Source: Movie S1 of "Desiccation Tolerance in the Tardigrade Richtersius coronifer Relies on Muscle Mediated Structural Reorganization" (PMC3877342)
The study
The authors collected tardigrades from mosses on Öland, Sweden, and asked whether the anatomical changes that accompany entry into anhydrobiosis (the reversible, dried, latent state, called a "tun" in tardigrades) are actively controlled or a passive result of water loss. They combined inhibitor treatments, survival counts, and confocal and electron microscopy.

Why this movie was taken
It documents the behaviour and outer form of the animal as it enters and leaves anhydrobiosis. No inhibitor, stain or fluorescent marker is mentioned for it; specimens from this site are naturally yellow. It was filmed with an Infinity X camera on a Leica MZ 16 microscope (x80 magnification), and clips were assembled in Windows Movie Maker, so cuts, fades or captions are possible. The first and last frames are very dark. Drying in the paper's protocol was completed within 30 min, but the movie's frame interval, playback speed and scale are not stated. Hydrated animals measured in the paper were about 460–700 µm long.

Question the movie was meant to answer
How do the body, legs and movements of the animal change, if at all, when surrounding water is removed and later returned?

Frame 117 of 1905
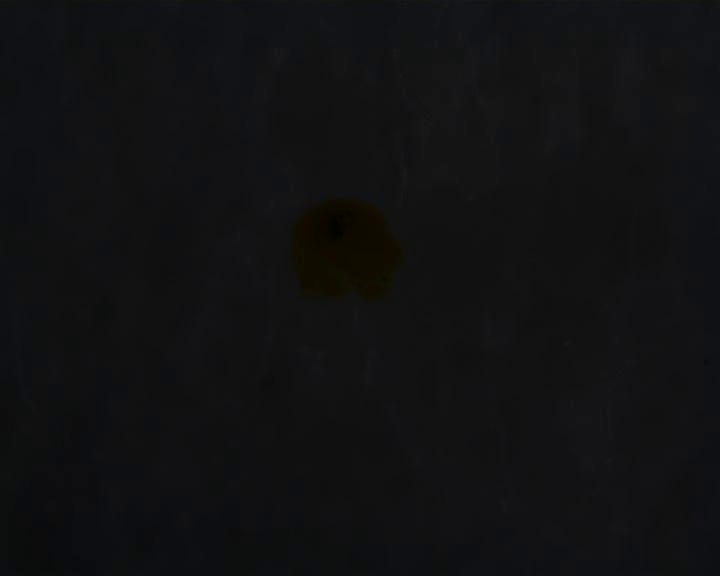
The subject is a single tardigrade, a millimetre-scale or smaller animal with four pairs of stubby, clawed legs and a flexible cuticle enclosing a fluid-filled body cavity. Tardigrades are known to move with longitudinal and leg muscles anchored to the cuticle. They have no circular body-wall muscle, so the pressurised cavity fluid re-extends whatever the muscles shorten. Storage cells float in that fluid around the gut. Water is therefore both the solvent for metabolism and the animal's skeleton, and its loss threatens both. In other work, drying tardigrades shorten and withdraw their legs into a tun, which reduces exposed surface and slows evaporation. The experiment asks whether that change is muscular work done while the animal still has water and energy, or simple collapse as water leaves.

Here the animal is compact and bent, with a rounded back and blunt lobes on the opposite side that could be legs or the two ends of the body folded toward each other. Its body looks full and smoothly domed, so it probably still holds much of its water. The dense internal patch is probably gut content, seen through the naturally pigmented body. A hydrated animal that is merely curled and one beginning to contract could both look like this; one dim frame shows neither movement nor how much water surrounds it.

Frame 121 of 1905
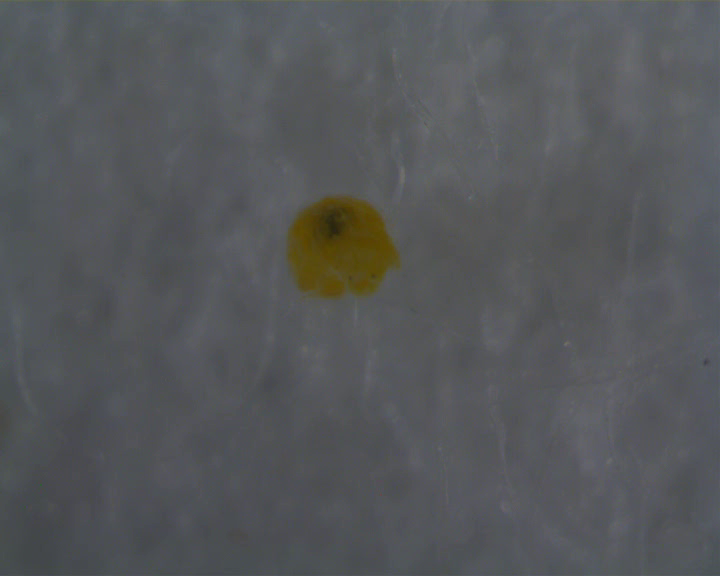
The tardigrade holds its compact posture over this very short interval. Its domed back, the dense patch of probable gut content and the overall outline all match the previous frame, and the brightening comes from the clip fading in, not from the animal. There is no sign yet of contraction, leg stepping or shrinkage, so whether the posture is held by muscle tension or by a body already short of water remains open.

The better light does show more anatomy. Two small dark spots sit side by side on one of the blunt lobes opposite the domed back. They are probably the paired eyespots, pigment-cup photoreceptors inside the head; this species does have eyes in life (PMC7003491). That lobe is then the head, flexed toward the belly, while the pointed projection beside it is probably a leg still outside the body outline. The animal is therefore strongly bent and shortened, but not a fully closed tun.

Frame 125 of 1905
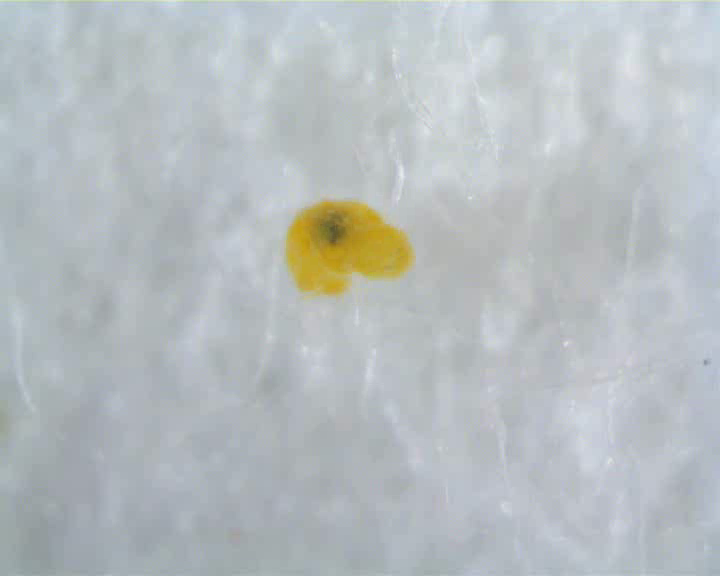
The tardigrade unbends: the end I took for the head swings out and away from the belly, opening a notch between it and the opposite end of the body. The part of the trunk around the probable gut content hardly moves, so the animal is bending about its middle rather than drifting. Local bending like this is most likely muscular. Probably the muscles along the belly relax while those along the back shorten, and the pressurised cavity fluid pushes the freed end outward into a smooth, rounded lobe. That requires working muscle and enough internal water to transmit force, so the earlier curl now looks more like a passing posture than a body already collapsing from water loss.

The probable eyespots are no longer visible, perhaps because the head also rolled, so its identity stays tentative. Legs cannot be told apart clearly. With the frame interval unknown, the speed of the bend cannot be judged.

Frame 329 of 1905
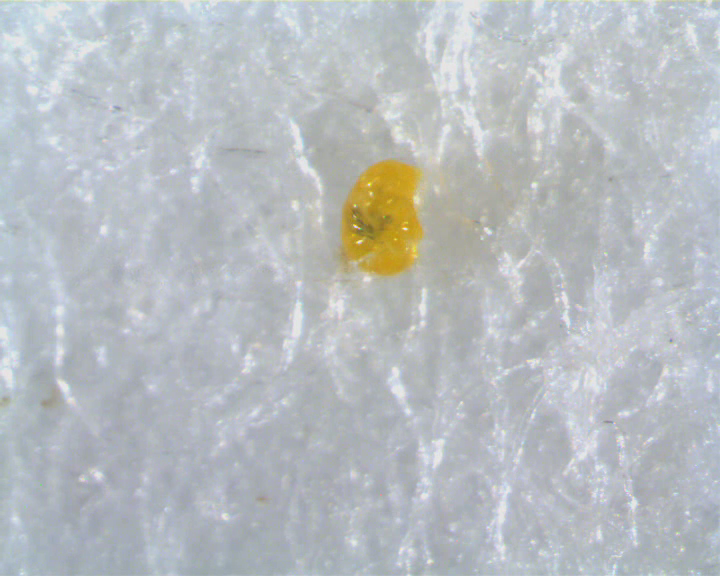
The tardigrade is still moving under its own power, and the movie's caption calls this stage "active, hydrated". Its head end straightens, folds back toward the belly, swings out and back several times, and then straightens fully once more, reaching about the same length as before. The rear meanwhile stays in one place beneath a fibre of the substrate, and the dense gut region turns within the outline. Repeated bending with reversals fits alternating contraction of longitudinal muscles against pressurised cavity fluid. Steady collapse from water loss would not reverse. This supports the earlier reading of the curl as a passing posture.

The first stretch is less certain evidence of muscle. The whole animal is shifted as it straightens, and glints appear almost at once on the cuticle and the fibrous substrate, probably because the surrounding water is draining to a thin film. That flow may have helped pull it out. The second stretch, with the scene steady, is better evidence. A pointed flank projection during the first stretch is probably a leg. The animal ends short and bean-shaped, without clearly distinguishable legs. This follows immediately after a full stretch, so it is probably bending or foreshortening and not a lasting contraction. There is no wrinkling or clear tun formation yet.

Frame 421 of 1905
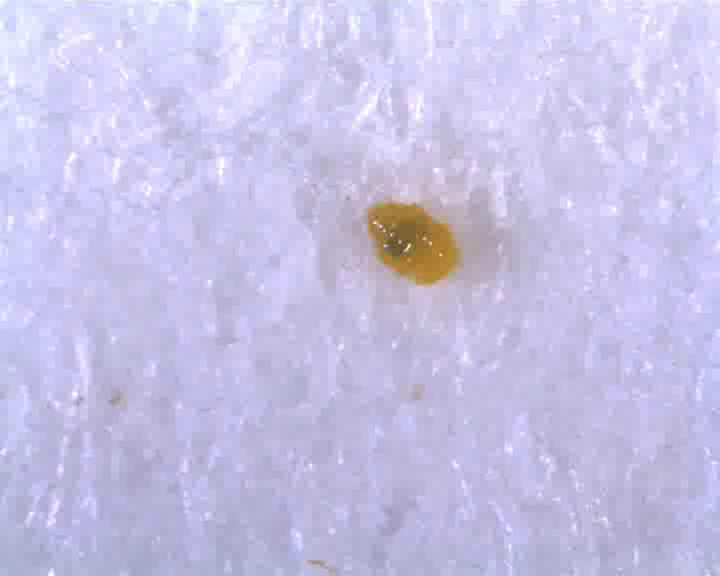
The tardigrade has closed up into a compact oval over a gap captioned "10 minutes later", which suggests tun formation is under way. The notch between its two ends is gone, and no head lobe or leg projects clearly from the outline. The longitudinal and leg muscles have probably drawn the ends and limbs inward while enough water remained for them to work. Less exposed cuticle would slow further evaporation. The contraction itself fell within the cut, so passive shrinkage cannot be excluded, nor can a view from another angle.

A greyer zone of substrate around the animal is probably residual moisture. The outline looks rounded, but this first image is too coarse to show fine folds, so the cuticle says little about how much water has been lost. The darker probable gut region now fills more of the outline, consistent with tissues packing closer together, but the altered lighting also darkens it. Size cannot be compared safely across clips, and one frame cannot show whether movement has stopped.

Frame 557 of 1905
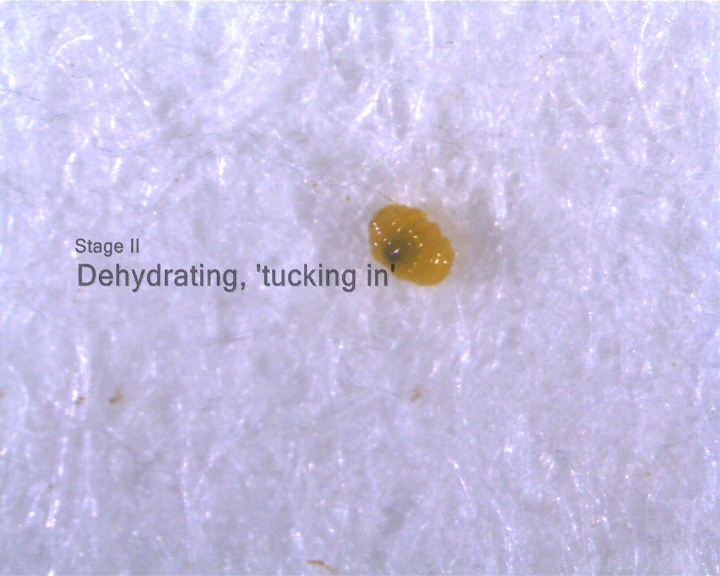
The tardigrade is still moving while it dries, and it draws itself into a shorter body. It first lengthens by roughly a tenth, with one end tapering, then shortens by nearly a fifth as the dense gut region shifts toward one flank, so it also rolls. The reversal favours muscular work over steady collapse. Longitudinal muscles probably pull the ends together. The visible width stays nearly the same throughout, so the volume displaced by shortening probably goes into a deeper body out of view, unless the animal is tilting or losing some fluid.

Transverse furrows cross the body and scallop one margin. The cuticle is probably buckling between muscle attachments as the trunk telescopes, with some slack added by water loss. No leg projects clearly, which agrees with the caption "Dehydrating, 'tucking in'", although leg withdrawal itself is not resolved. The surrounding substrate still looks partly damp, so the animal probably retains enough water for contraction.

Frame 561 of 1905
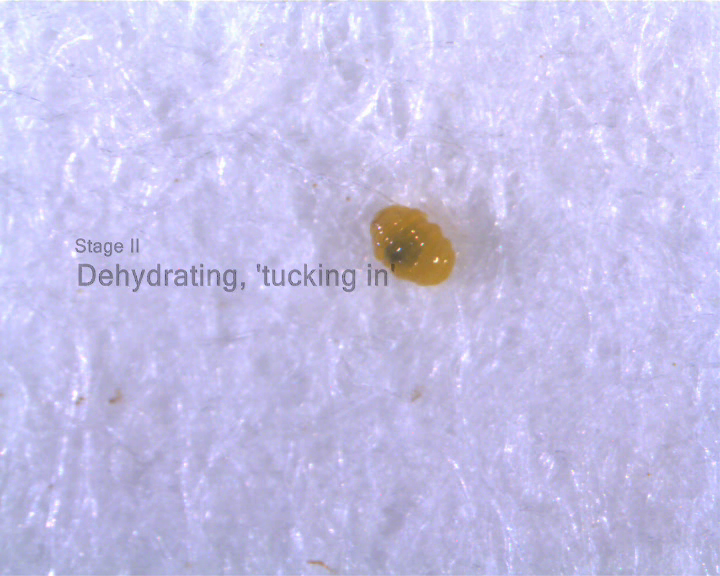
The tardigrade keeps its short, furrowed, partly tucked form over this very brief interval, with at most a slight adjustment. The end nearest the dense gut region draws in a little and that region sits marginally farther from the flank, while the opposite end barely moves and the surrounding fibres stay put. This could be a small pull by longitudinal muscles or a slight continuation of the roll, but the shift is too small to separate muscular work from passive settling.

The transverse furrows and scalloped margin persist, so the trunk has not re-extended. Sustained muscle tension could be holding it short, or lower fluid pressure could be leaving too little force to push it back out; probably both contribute as water leaves. No leg emerges, and the substrate beside the body still looks damp, so nothing here shows that drying is complete or that movement has stopped.

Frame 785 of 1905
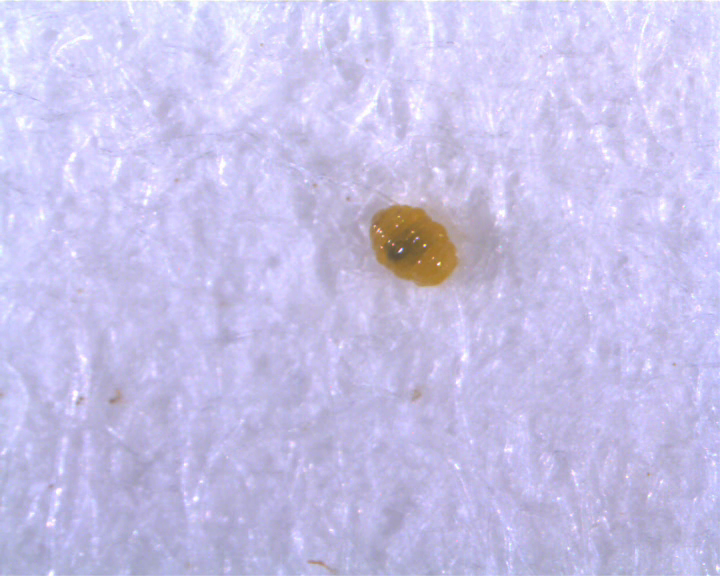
The tardigrade is still working its muscles inside the partly formed tun: it lengthens, pulls in, stretches out again with one end pushed forward into a blunt corner, then shortens back to a compact oval. The dense gut region slides and turns with each cycle while the fibres around it stay put, so the force comes from within the animal. Longitudinal muscles probably shorten the trunk, and the body fluid pushes it back out when they relax. This weakens my earlier suggestion that fluid pressure was already too low for re-extension.

The net change is small. The animal ends about as long as it began, but the deeper notch along one flank has evened into a regular, finely scalloped margin, probably because the cuticle is folding more uniformly between muscle attachments, although a roll could also hide the notch. No leg clearly emerges. The last two stages differ little, which may be a pause but does not show that movement has stopped.

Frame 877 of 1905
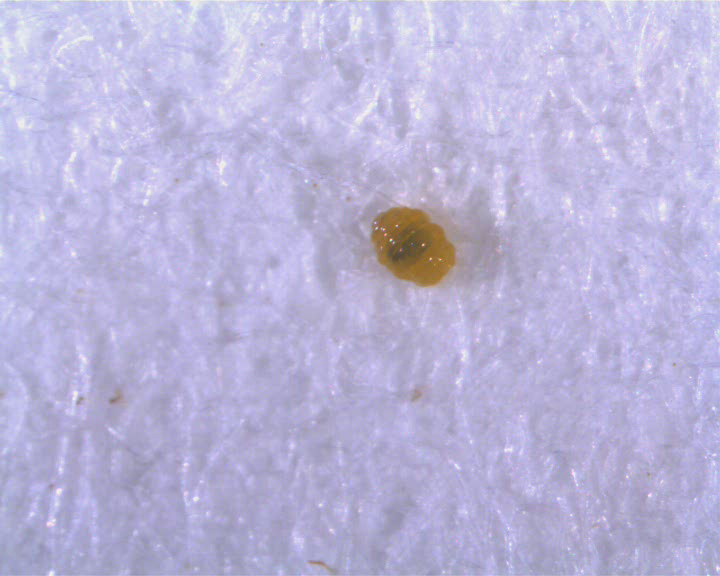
The tardigrade has nearly stopped making large movements and settles into its tun-like form. It no longer makes the wide stretches seen before. Its trunk shortens slowly by a little under a tenth, with at most a slight recovery at the end, while the furrows across it remain and the flank away from the dense gut region becomes indented between rounded lobes. The even scalloping I described last time was therefore not a stable state. Cuticle is probably folding inward between muscle attachments, either because longitudinal muscles hold the trunk short or because water loss leaves the cavity fluid too little volume to keep the wall taut. A slow, mostly one-way change fits either cause, and a slight roll could also bring the notch into view.

The dense gut region looks broader and more central, consistent with a small roll or tissues packing together, though the dimming light at the end exaggerates its darkness. No leg emerges, and the surrounding substrate still looks damp, so this quieter phase does not establish that the animal is fully dry or has entered anhydrobiosis.

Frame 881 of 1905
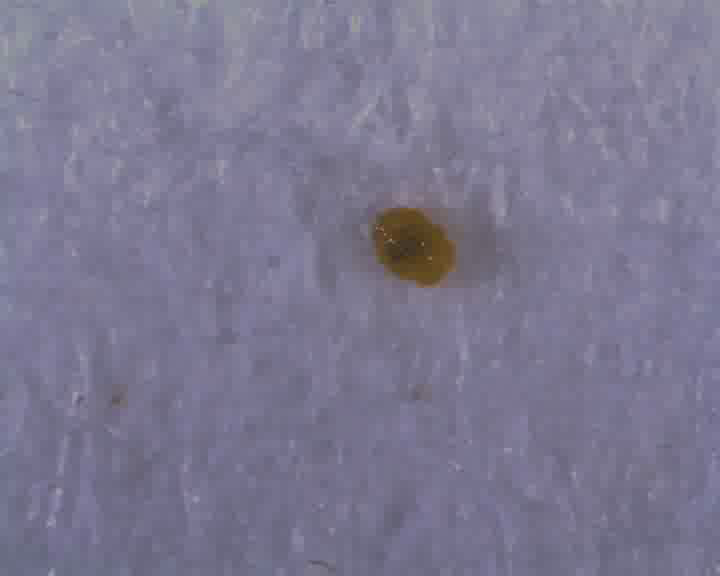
The tardigrade does not visibly change over this very brief interval. It stays contracted, with the same compact outline, the indentation on the flank still faintly detectable and no leg projecting. The clip is fading out, so the apparent loss of transverse furrows and darkening of the probable gut region cannot be read as cuticle smoothing or further drying.

The last clear view of this stage therefore leaves the animal as a short, furrowed, tun-like body on substrate that still looks damp. It reached that form after repeated lengthening and shortening, which supports muscular work during at least part of tun formation. What holds it short now is unresolved: sustained muscle tension, reduced cavity fluid, or probably both. Stillness across so few frames cannot show that muscles have stopped working or that anhydrobiosis has begun, and any final water loss may fall within the coming cut.

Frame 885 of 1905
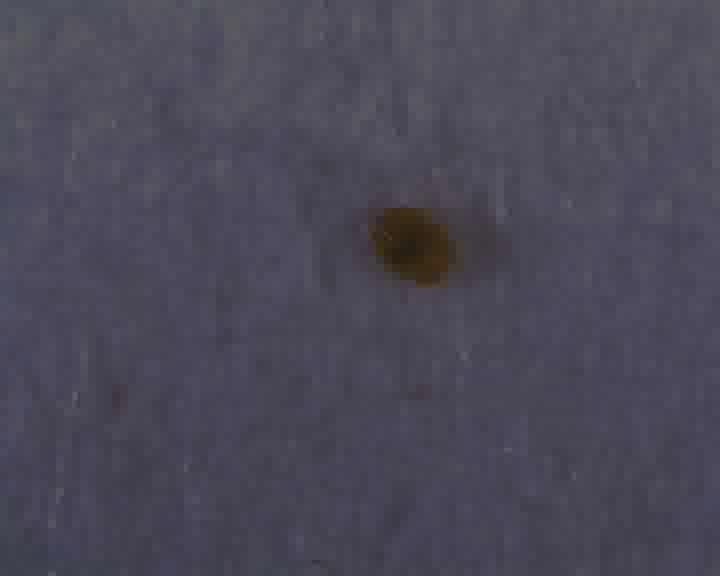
The tardigrade shows no visible change: it stays in the same short, compact form and in the same place, with both ends drawn in and no leg projecting. The fade has deepened, so the darker body and the loss of the flank indentation and remaining furrow detail say nothing about the cuticle, the gut or the water content.

The animal therefore leaves this stage contracted, but whether its muscles are still pulling or the loss of cavity fluid alone now keeps it short cannot be judged. If the next clip shows a smaller, more wrinkled body, that would point to further water loss after the visible movements ended. Re-extension once water returns would show that the contraction is reversible, though not by itself what produced it.

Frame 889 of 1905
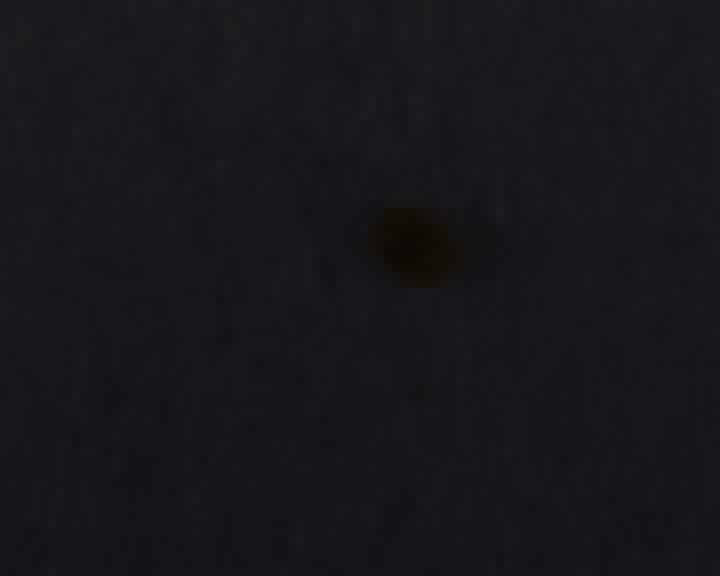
The tardigrade shows no detectable change: it remains a short, compact oval in the same place, with no end pushing out and no leg projecting. The fade is now almost complete, so its darkening and coarser outline carry no information about drying, cuticle folding or the gut.

The visible record of "tucking in" therefore ends with a contracted animal that moved repeatedly before it grew quiet, so muscles were working during at least part of the process. Whether they are still holding tension, or have slackened inside a body that now has too little cavity fluid to re-extend, remains open. The surrounding substrate still looked damp in the last clear view, so the animal probably had more water to lose, and the transition into the dry, latent state has not been shown.

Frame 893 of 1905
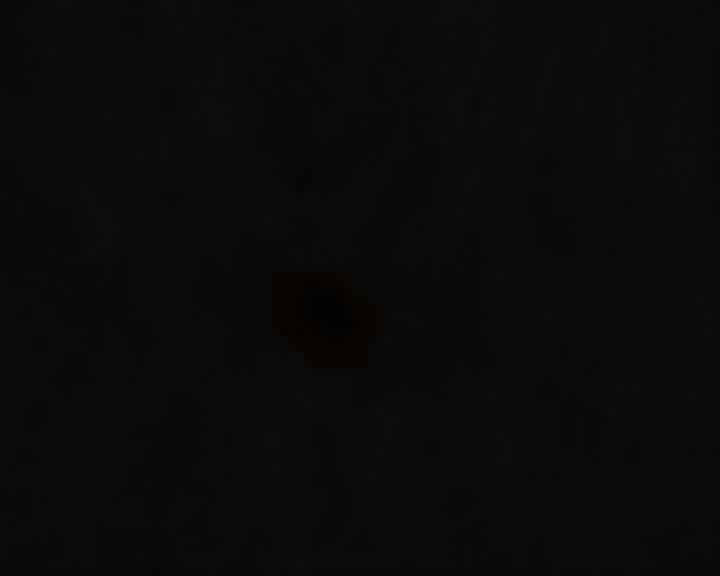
The tardigrade now appears in a new clip, still compact, with no head or leg visibly extended. Its changed place and surroundings come from the cut, so they do not show that it crawled. It also looks clearly longer than the contracted animal at the end of the previous clip. Further drying would not produce that, so either the magnification has changed or this is another individual. If this is a later stage of drying, a tun-like form is again what is seen, perhaps because too little cavity fluid remains to push the trunk back out, even if the muscles have since relaxed. The clip is only beginning to fade in, though, so an animal that is still contracting, or one about to be rehydrated, could look the same.

A darker core sits inside a paler rim, probably gut content and tissues packed within the pigmented body, but at this light level it cannot be read as tighter packing. The darker zone of substrate around the animal might be residual moisture or just shadow, so neither full drying nor the latent state can be inferred yet.

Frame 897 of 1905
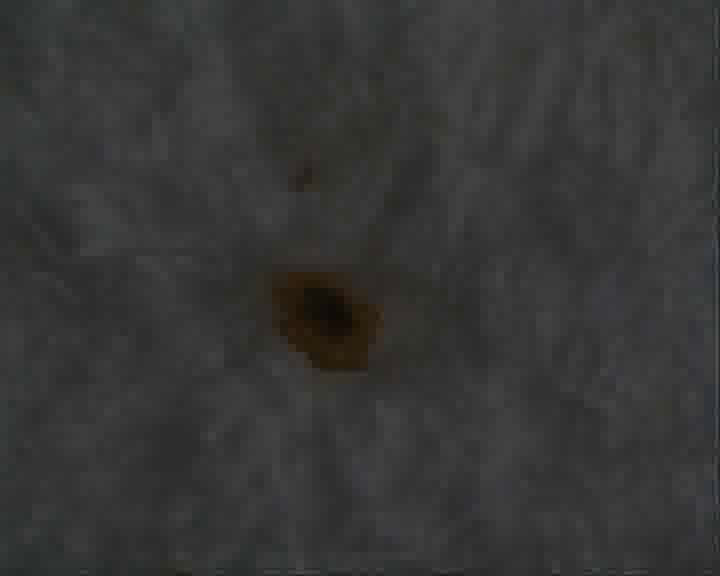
The tardigrade stays short and closed over this brief interval. Its outline, orientation and position match the previous frame, with no head or leg projecting and no end pushing out; only the fade-in changes the view. A fully tucked body like this is what a tun would look like, with little cuticle exposed to the air. An unchanged outline across one fade cannot separate an animal that could still contract from one too dry to do so.

The better light shows the dense, probably gut region lying off-centre, close to one flank, inside a paler body whose margin looks slightly angular. That could be cuticle sinking against the tissues as cavity fluid is lost, but fine furrows are not resolved, so it remains a guess. The darker surround I suggested might be moisture is now faint and poorly bounded, so it is weak evidence of remaining water. The view is still too dim and coarse to tell whether the substrate is wet or dry.

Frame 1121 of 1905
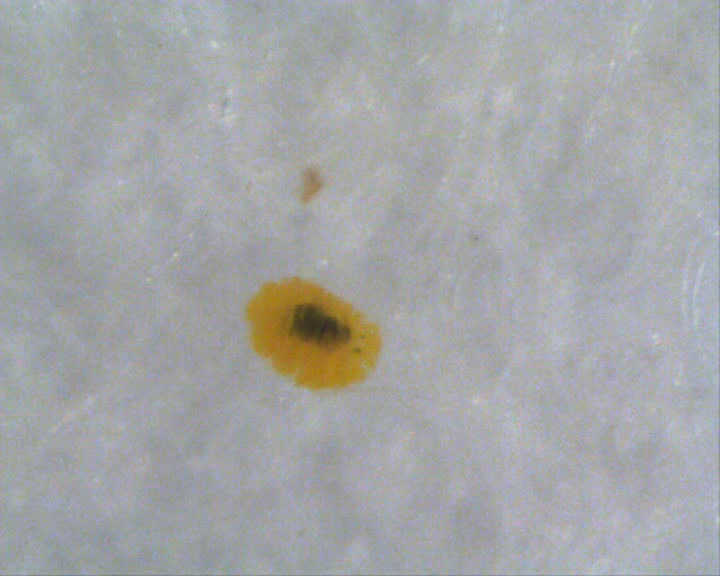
The tardigrade passes from a dry tun into rehydration and begins to swell before any limb reappears. In the stage captioned "Anhydrobiotic, tun stage" it is angular and tightly ridged, consistent with cuticle sunk around packed tissues. That stage is shown as a single held picture, so it documents the form of the tun but cannot show whether the animal was motionless, let alone metabolically arrested. The dry cuticle and fibres glint strongly, and those glints fade under water.

After "Adding water", the body soon becomes about a sixth longer and a sixth broader than the tun, while a nearby particle keeps about the same size and nearly the same place. The margin fills into a rounded, finely scalloped oval. The first moments of wetting are hidden by blur. Water is probably crossing the cuticle down its osmotic gradient, refilling cavity and cells. Such swelling needs no muscle, and growth in both dimensions fits filling. No bending or leg extension is evident. The paler body probably reflects dilution and weaker light scattering. Two small dark spots near one end could be eyespots or gut fragments.

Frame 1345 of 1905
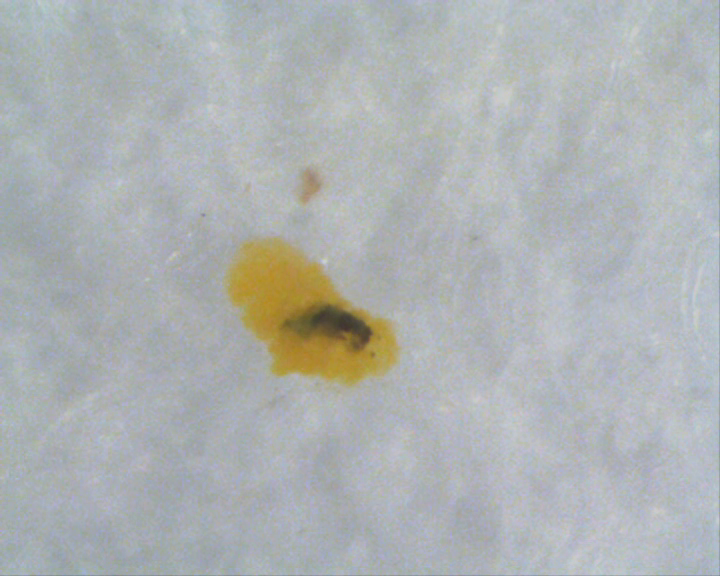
The tardigrade is re-extending as it rehydrates: the trunk grows about a third longer while its width hardly changes and the reference particle beside it stays put. Its compact oval opens into a broad lobe at one end and a narrower one at the other, with a concave flank between them. After the first filling, which widened the body too, growth is now mainly lengthwise, as expected if fluid pressure is unfolding a telescoped trunk. The broad lobe also becomes paler and smoother, as expected if its tissues spread apart.

The probable gut contents stretch from a compact block into a curved band, so the inside lengthens with the body wall. The band reaches close to the two small dark spots, but these stay separate and side by side at the narrower end, so they are probably eyespots and that end the head. A blunt point on one flank, probably a leg starting to emerge, appears early and persists as a corner.

Once, the broad end and gut region swing abruptly to a new angle and then hold it, amid otherwise smooth growth. This could be a first twitch of returning muscle, elastic release of a stuck fold, or a cut in the film. Without reversals or leg strokes, active movement is not yet established.

